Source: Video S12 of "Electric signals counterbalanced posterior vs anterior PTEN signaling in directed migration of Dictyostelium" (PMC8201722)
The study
The authors apply direct-current electric fields (EF) to developed, single Dictyostelium cells of different genotypes, film their movement and GFP-tagged signalling proteins, and test what the phosphatase PTEN does in the response.

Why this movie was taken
It is the mutant counterpart of a wild-type movie of the same marker. The cells are pten- (no PTEN, an enzyme that dephosphorylates the membrane lipid PIP3) and express PHCrac-GFP, which binds PIP3 and is used as its indicator. Single panel, greyscale GFP fluorescence; brighter means more PHCrac-GFP. The printed arrow gives the EF direction, from anode (+, left) to cathode (-, right). The methods say cells were pretreated with MG132 to block proteasomal degradation and imaged every 20 s. There is no clock or scale bar. The field strength for this movie is not stated (the related figure gives 30 V/cm for wild type), and its caption mentions no latrunculin.

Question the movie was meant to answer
In cells lacking PTEN, where is PHCrac-GFP within the cell during EF exposure, and does its distribution relate to the field direction?

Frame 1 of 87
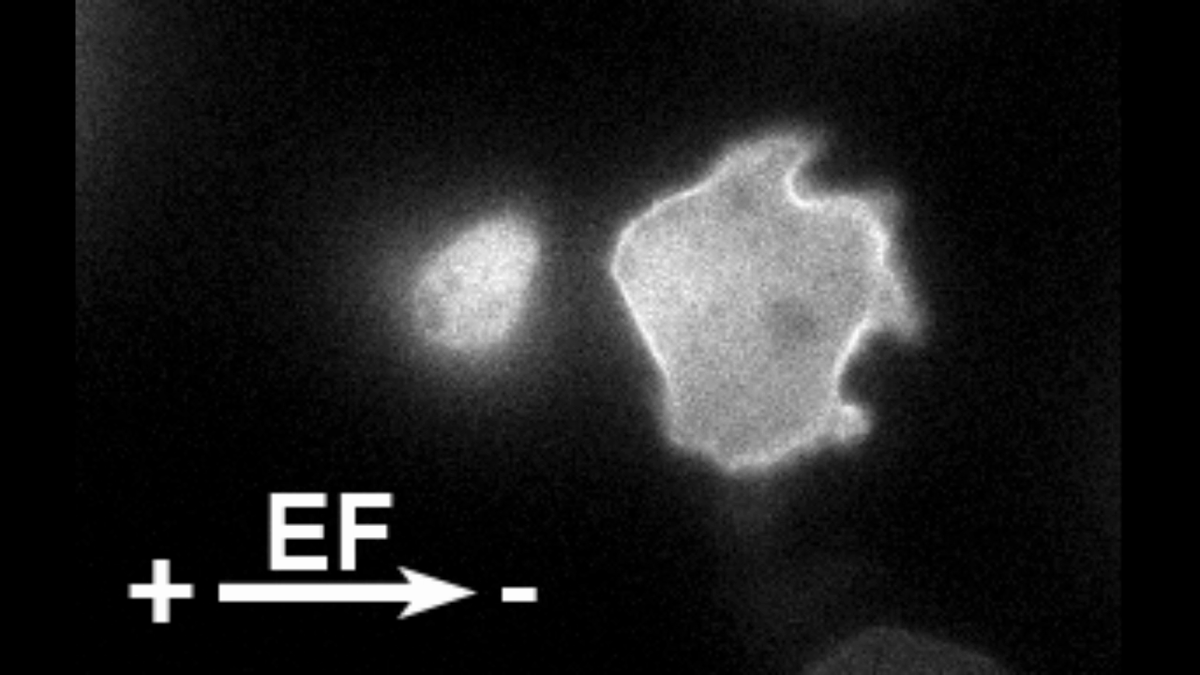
PHCrac-GFP moves between the cytosol and the inner face of the plasma membrane, so its position shows where PIP3 is plentiful. In wild-type Dictyostelium, PI3K makes PIP3 at the leading edge while PTEN removes it from the sides and rear, which confines the lipid to the front, where it promotes actin-driven protrusion. These cells lack PTEN, so PIP3 should spread and persist, though other phosphatases such as the 5-phosphatases can still degrade it. The experiment asks whether an electric field can still bias PIP3 toward one side without PTEN.

The large, flattened cell already carries PHCrac-GFP around nearly its whole perimeter, including the smooth membrane facing the anode, so PIP3 is not confined to one front. Its shape is nonetheless polarised: lobes and ruffles crowd the cathode-facing and upper margins, separated by concave notches, and the anodal side is smooth and taut. Folded membrane in ruffles can add brightness, but the smooth anodal rim is hard to explain that way. The smaller neighbour keeps its reporter mostly cytosolic with no clear rim; it is probably rounded and partly out of the focal plane, so its membrane PIP3 cannot be judged. One frame cannot show whether the field caused the large cell's asymmetry.

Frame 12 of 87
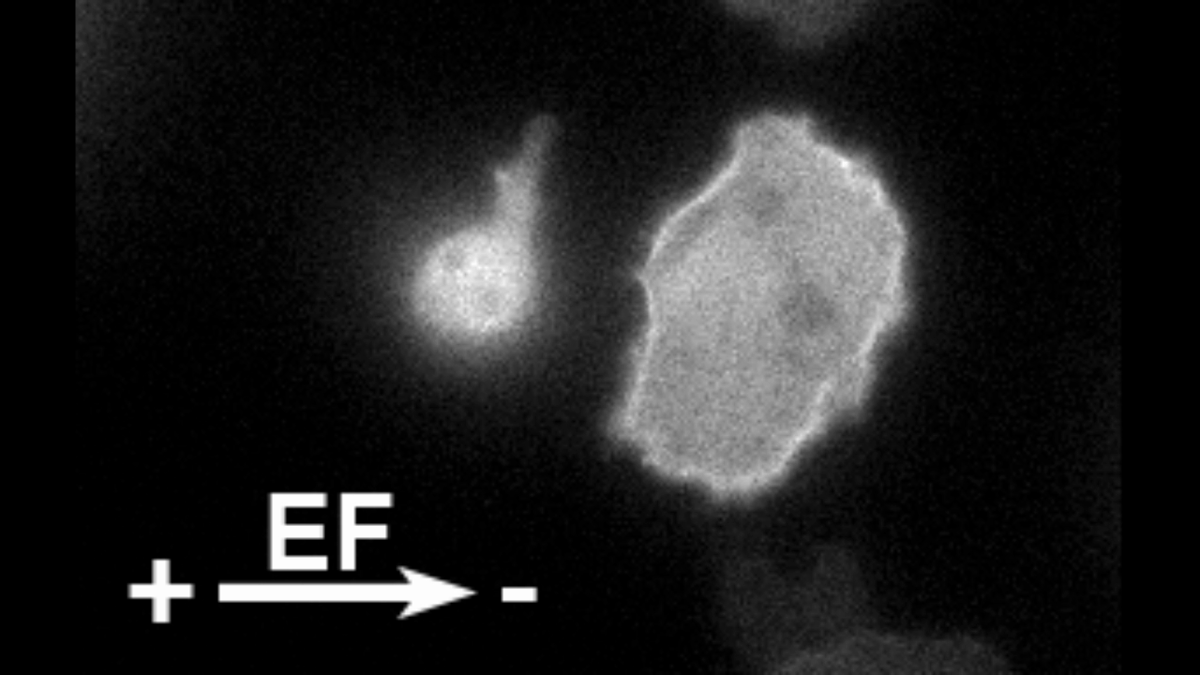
Without PTEN, the large cell keeps PHCrac-GFP around almost its entire membrane while its outline remodels, so PIP3 is staying widespread rather than following one front. Over about 60 s (three 20 s imaging intervals), the cathodal notches fill in and a narrow cathode-facing projection lengthens within 20 s, then withdraws over the next 40 s. Meanwhile the lower anodal corner pushes outward and becomes ragged, while the upper anodal margin pulls inward. The cell ends up longer across the field than along it, with little net displacement.

The smooth anodal side noted earlier was therefore temporary, and the shape asymmetry was not a stable field-aligned polarity. Widespread PIP3 probably lets actin-driven protrusions start at many sites and compete, although PIP3-independent Ras or TORC2 signalling could also drive them.

The neighbour's rounded body extends a thin process, mostly across the field. Its reporter still looks cytosolic, so the process cannot be tied to local PIP3.

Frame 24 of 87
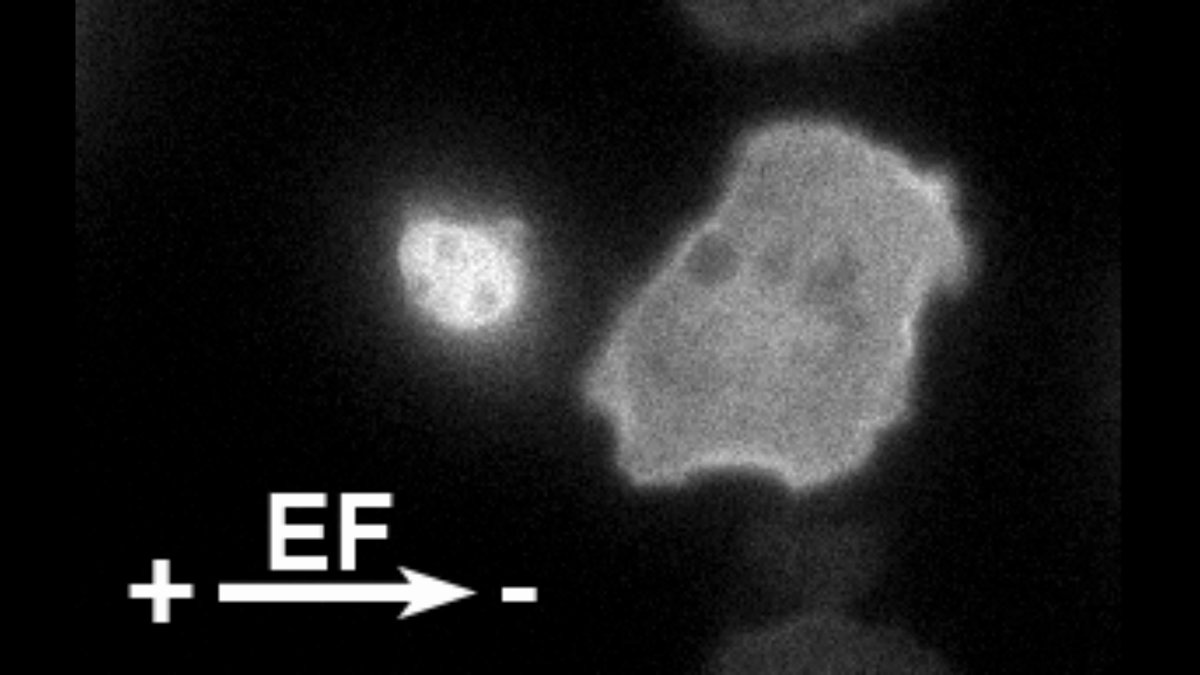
Without PTEN, the large cell keeps making protrusions in opposing directions. Over about 60 s its upper cathodal corner pushes out, first as a thin lobe beyond the bright rim and then as a broad projection, while its lower anodal corner also advances. The cell therefore widens towards both electrodes rather than committing to one front. Its footprint grows by about a fifth while its cytosol dims and its total fluorescence barely changes, so it is flattening as it spreads. Its lower margin flattens, then draws inward between two corners, probably through local myosin II contraction or stretching between adhesions.

That concave edge keeps a clear PHCrac-GFP rim, so PIP3 marks drawn-in as well as protruding membrane. Elsewhere the rim has weakened against the cytosol, especially along the upper anodal margin. This could mean 5-phosphatases are removing some PIP3, but a focus change or thinner edges would look similar. No lasting cathodal or anodal bias emerges. The dark, reporter-free compartments are probably vacuoles.

The neighbour withdraws its process and raises a brief anodal bump that is largely reabsorbed, still without a resolvable rim.

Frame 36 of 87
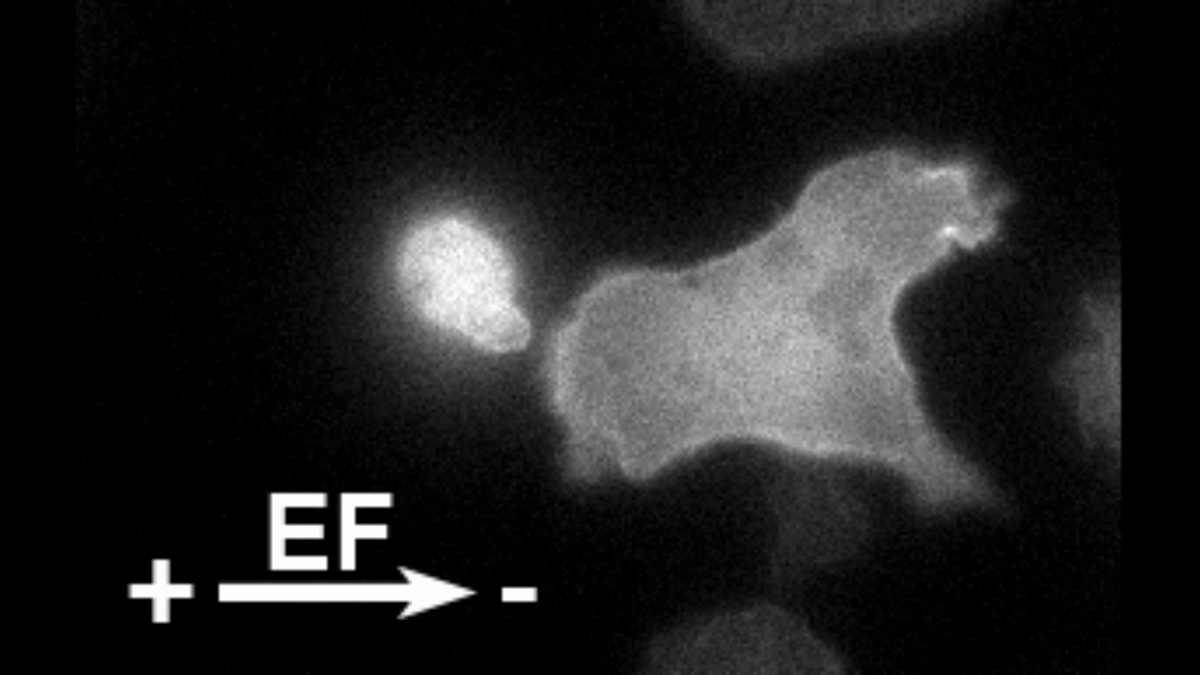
The PTEN-null cell now pulls itself into three competing lobes, stretching along the field axis in both directions. Over about 60 s, thin sheets spread and fill in on the anodal side, while the upper cathodal lobe bends into an arm and the lower cathodal corner extends into a tapered one. A notch between the two cathodal arms deepens into a smooth arc, probably as myosin II cortical tension draws in membrane between adhesive ends.

PHCrac-GFP is now less uniform: it is strongest in the ruffled tip of the upper cathodal arm, clear around the anodal lobe, and weaker along much of the concave margins. PIP3 may therefore still be produced or retained locally without PTEN, although folded membrane could exaggerate the tip signal. With rims at opposite ends, this single bright tip does not establish a cathodal bias.

The neighbour elongates toward the large cell, then bears a small rounded, bleb-like bump. A faint PHCrac-GFP rim outlines this bump, the first hint that its membrane also carries PIP3 where the cell is thin enough to see it.

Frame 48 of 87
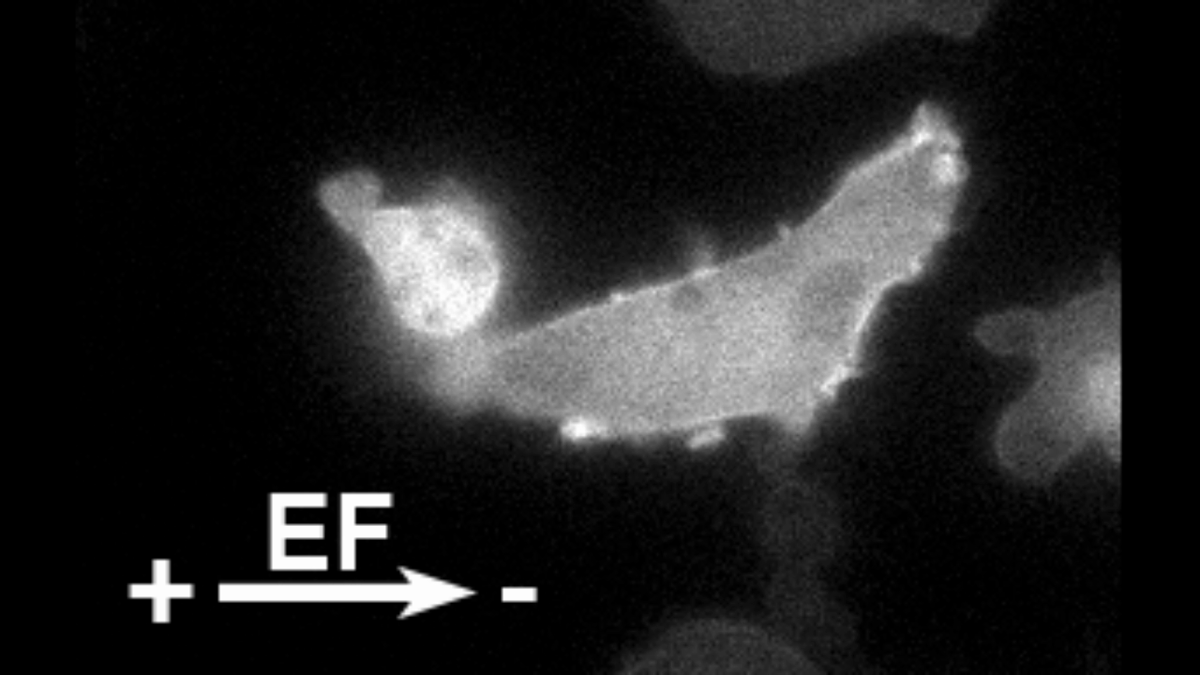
The PTEN-null cell resolves its three-way competition by withdrawal, collapsing over about 60 s into one long, bowed body lying oblique to the field. The lower cathodal arm goes first, within a single 20 s interval, briefly leaving a thin strand that is probably a retraction fibre. The anodal lobe meanwhile splits in two: one branch reaches the neighbour, where the cells touch or overlap, while the lower branch narrows and is pulled in by the end. Myosin II contraction and adhesion release probably drive these withdrawals.

PHCrac-GFP concentrates where the cathodal arm collapsed, then along that margin, and in new spots on the lower edge near the lost anodal branch. PIP3 therefore probably persists on retracting membrane, although bunched membrane could add signal. The upper cathodal arm keeps its bright tip but turns more across the field, so cathodal bias remains unproven.

The neighbour loses its bump and pushes out a process on the opposite, anodal side. This starts as a small spot as bright as the much thicker body, so PHCrac-GFP is probably concentrated there for a moment; the process then dims as it lengthens and ends in a rounded lobe.

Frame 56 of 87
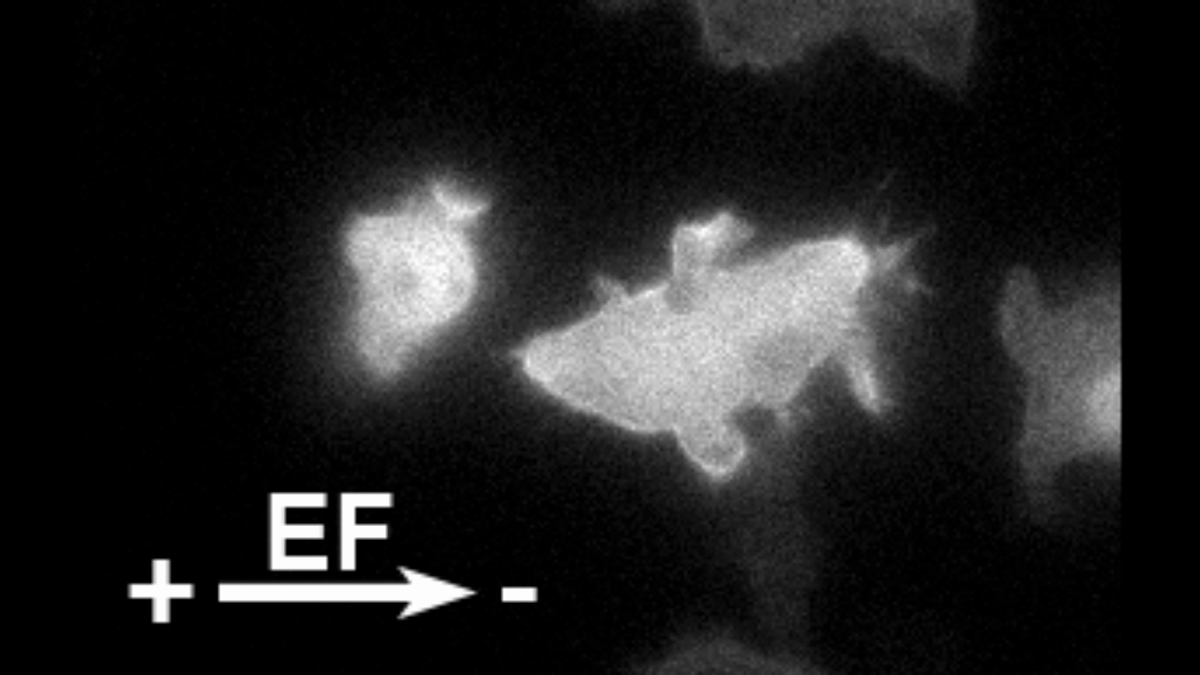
The PTEN-null cell now contracts from both ends within about 40 s, probably through myosin II and adhesion release, while new protrusions form along its flanks. The cathodal arm withdraws mostly in the first 20 s, later showing fine strands beyond its tip, probably retraction fibres. The anodal end then pulls away from the neighbour. The shorter body's brighter cytosol probably reflects thickening, which would also hide rim contrast.

PHCrac-GFP outlines the blunt cathodal tip strongly at first, then less distinctly, and a rim later marks the withdrawing anodal tip, so PIP3 can remain on either withdrawing end. It also marks new sites: a knob on the upper flank becomes a branched ruffle with a bright tip, and a curved flap below becomes a rimmed lobe, possibly a macropinocytic cup. That lobe grows where one lower-edge spot lay, so the spot probably marked an incipient protrusion rather than retracting membrane. With protrusions largely across the field, cathodal bias remains unsupported.

The neighbour loses its anodal lobe and raises a bright ruffle, a second brief sign of local reporter enrichment.

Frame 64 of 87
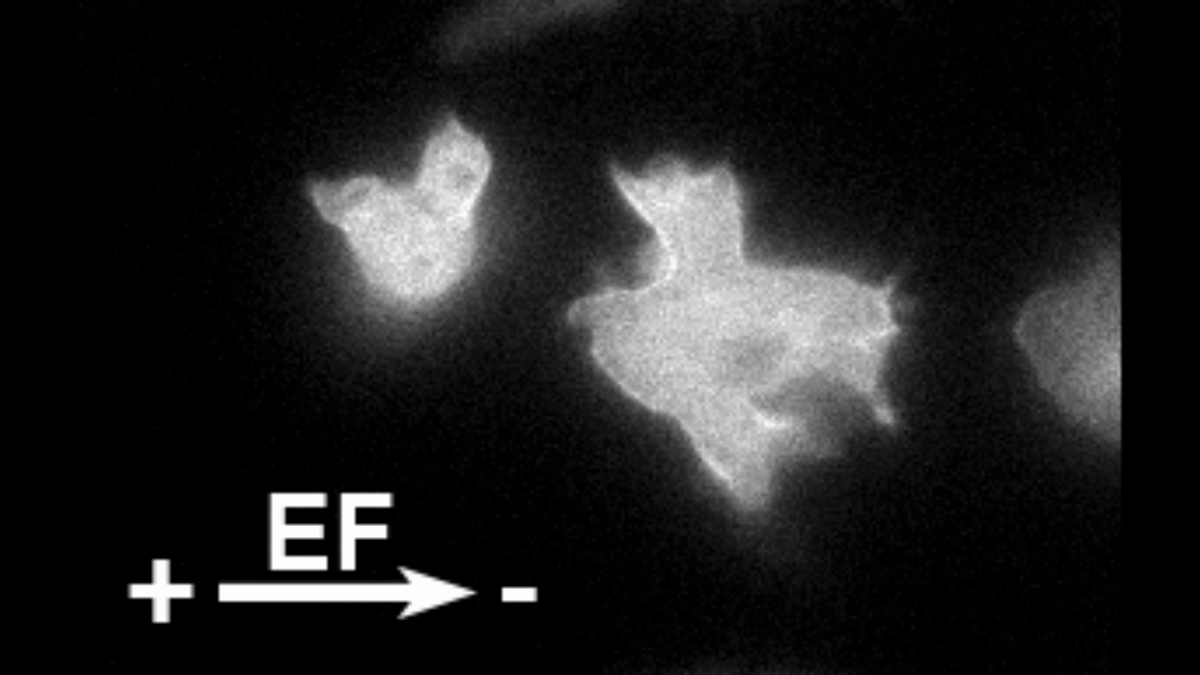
The PTEN-null cell now spreads mainly across the field, as flank protrusions mature on opposite sides over about 40 s while its anodal end withdraws. The upper ruffle broadens into a flared lobe and the lower lobe into a tapered pseudopod, so the latter was probably not a macropinocytic cup. The cathodal end stops withdrawing: thin cytoplasm fills the space among its strands within about 20 s, so some may have been filopodia or ribs of a thin sheet rather than retraction fibres.

PHCrac-GFP is clear along the anode-facing edges of both flank lobes, including a smooth concave stretch, and on folds at the cathodal end. PIP3 thus still appears on several faces, although steep or folded membrane could add brightness. The flank growth gives no evidence of cathodal alignment.

The neighbour withdraws its lower tail and raises two diverging lobes. Faint PHCrac-GFP rims appear on these thinner extensions, as on its earlier bump, so rounding or focus probably hides membrane PIP3 on its body.

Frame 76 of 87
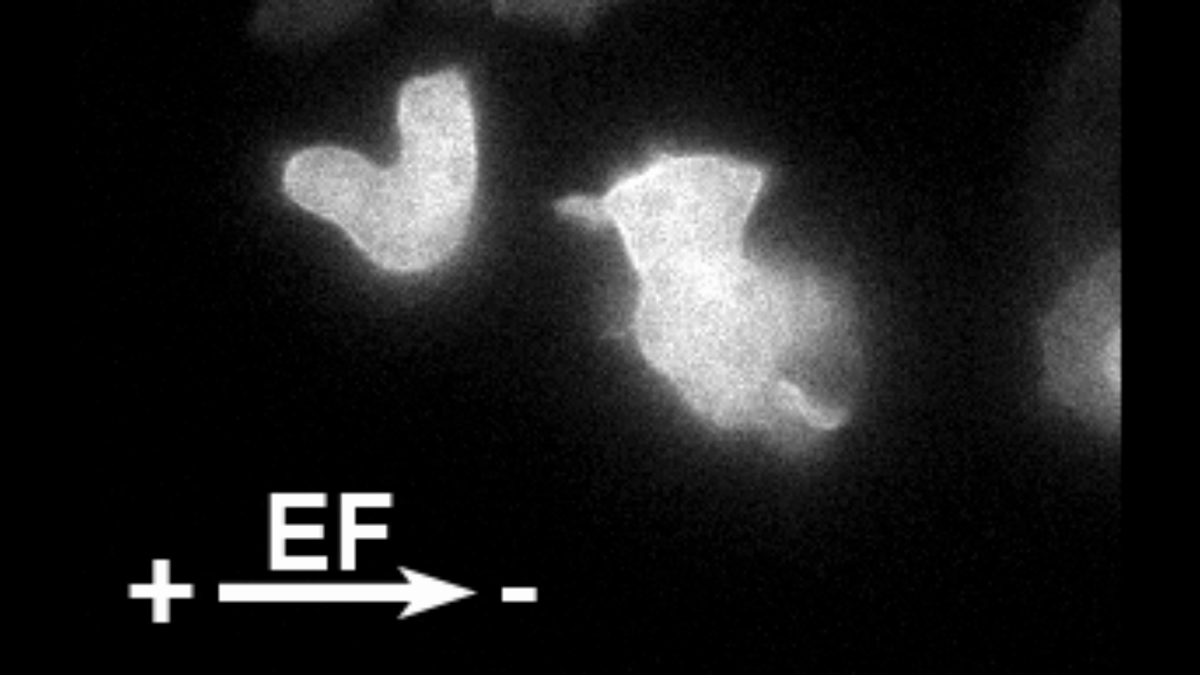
The PTEN-null cell gives up its lower pseudopod and cathodal end over about 60 s, leaving the upper lobe as its main spread region. The cathodal strands are replaced within about 20 s by a smooth lobe with a PHCrac-GFP rim. That lobe then narrows to a bright tip and finally blurs while the upper margin stays sharp, so it probably detaches and lifts rather than reflecting a whole-field focus change. The lower pseudopod first sends out a faint terminal lobe, then shortens, probably through myosin II contraction.

Within the upper lobe, PHCrac-GFP is strong first on the cathode-facing edge, then at the upper anodal corner, where a thin process later points toward the anode. Locally enriched PIP3 therefore shifts between faces without settling cathodally. A folded edge beside the lifted region is also bright, perhaps from stacked membrane.

The neighbour lengthens both lobes. A clear PHCrac-GFP rim appears on the upper lobe's cathode-facing side, then weakens as both tips become smooth, so that enrichment was transient too.

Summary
Dictyostelium PI3K makes PIP3, and PTEN normally confines it to the front. These PTEN-null cells lack that restraint, so PIP3, reported by PHCrac-GFP, can mark several faces at once. The film holds 20 successive images, each shown for about four frames; at 20 s per image it covers about 380 s, and nothing new follows frame 76.

At 0 s the large cell was broad and flat, with PHCrac-GFP around nearly its whole perimeter. By 120 s it had advanced at opposing corners, flattening as its rim grew less uniform. At about 180 s it pulled into three competing lobes, which collapsed by 240 s into one bowed body with PHCrac-GFP patches at its cathodal tip and lower edge. It then withdrew both ends and grew flank protrusions (280–320 s). By 380 s it was compact, with one upper lobe and a blurred, probably lifted cathodal side. Whole arms vanished within 20 s; myosin II contraction and adhesion release probably drove this, though no marker here reports either.

The neighbour, rounded at first, later formed two lobes and shifted upward and somewhat anodally. The large cell made little net progress, and none cathodally.

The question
PHCrac-GFP lay in the cytosol and along much of the plasma membrane, without a stable relation to the field. It marked both anode- and cathode-facing membrane in frame 1, a drawn-in lower margin in frame 24, and scattered patches in frame 48. The bright cathodal tip in frames 36–48 was transient; by frame 56 flank protrusions carried signal, and by frame 76 the upper anodal corner did too. Up to 320 s the large cell's rim averaged about 1.1 times its interior on both cathodal and anodal faces. In a companion latrunculin movie, most rounded cells carried cathode-facing crescents 1.4 to 3 times their interior, a far stronger bias, although cell shape and treatment differ.

The movie answers partly. Widespread, shifting localisation is clear in one cell, but the neighbour's thickness hid its membrane for much of the time. Without a field-off period, field reversal or more cells, a weak bias cannot be excluded, nor can patterns be attributed to the field or to PTEN loss. The same footage is also posted as Video S11, so the genotype rests on the caption.

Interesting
1. PHCrac-GFP changed from a near-continuous rim (frame 1) to patches (frame 48). PIP3 may still be patterned by local PI3K activity and 5-phosphatases. Confidence is moderate, because folded membrane also brightens. A co-expressed membrane marker, with PI3K inhibition or loss of the 5-phosphatase Dd5P4, would test this.

2. A lower-edge PHCrac-GFP spot in frame 48 lay where a rimmed lobe stood 40 s later, by frame 56. PIP3 may prime protrusion sites, but other bright membrane was withdrawing, so PIP3 alone may not commit an edge to advance. Confidence is low to moderate. Fast TIRF imaging of PHCrac with an F-actin reporter would show the order, and local optogenetic PI3K activation would test causation.

3. The large cell's footprint grew by nearly 30% to a peak at about 140–160 s, then fell by about 40% from that peak by 380 s, when its cathodal side had apparently lifted. Weakened adhesion or increased contractility could explain the loss, as could MG132 or light damage. Confidence is moderate for the shape change and low for its cause. Interference reflection microscopy with a myosin II reporter, plus no-field, no-MG132 and low-light controls, would separate these.

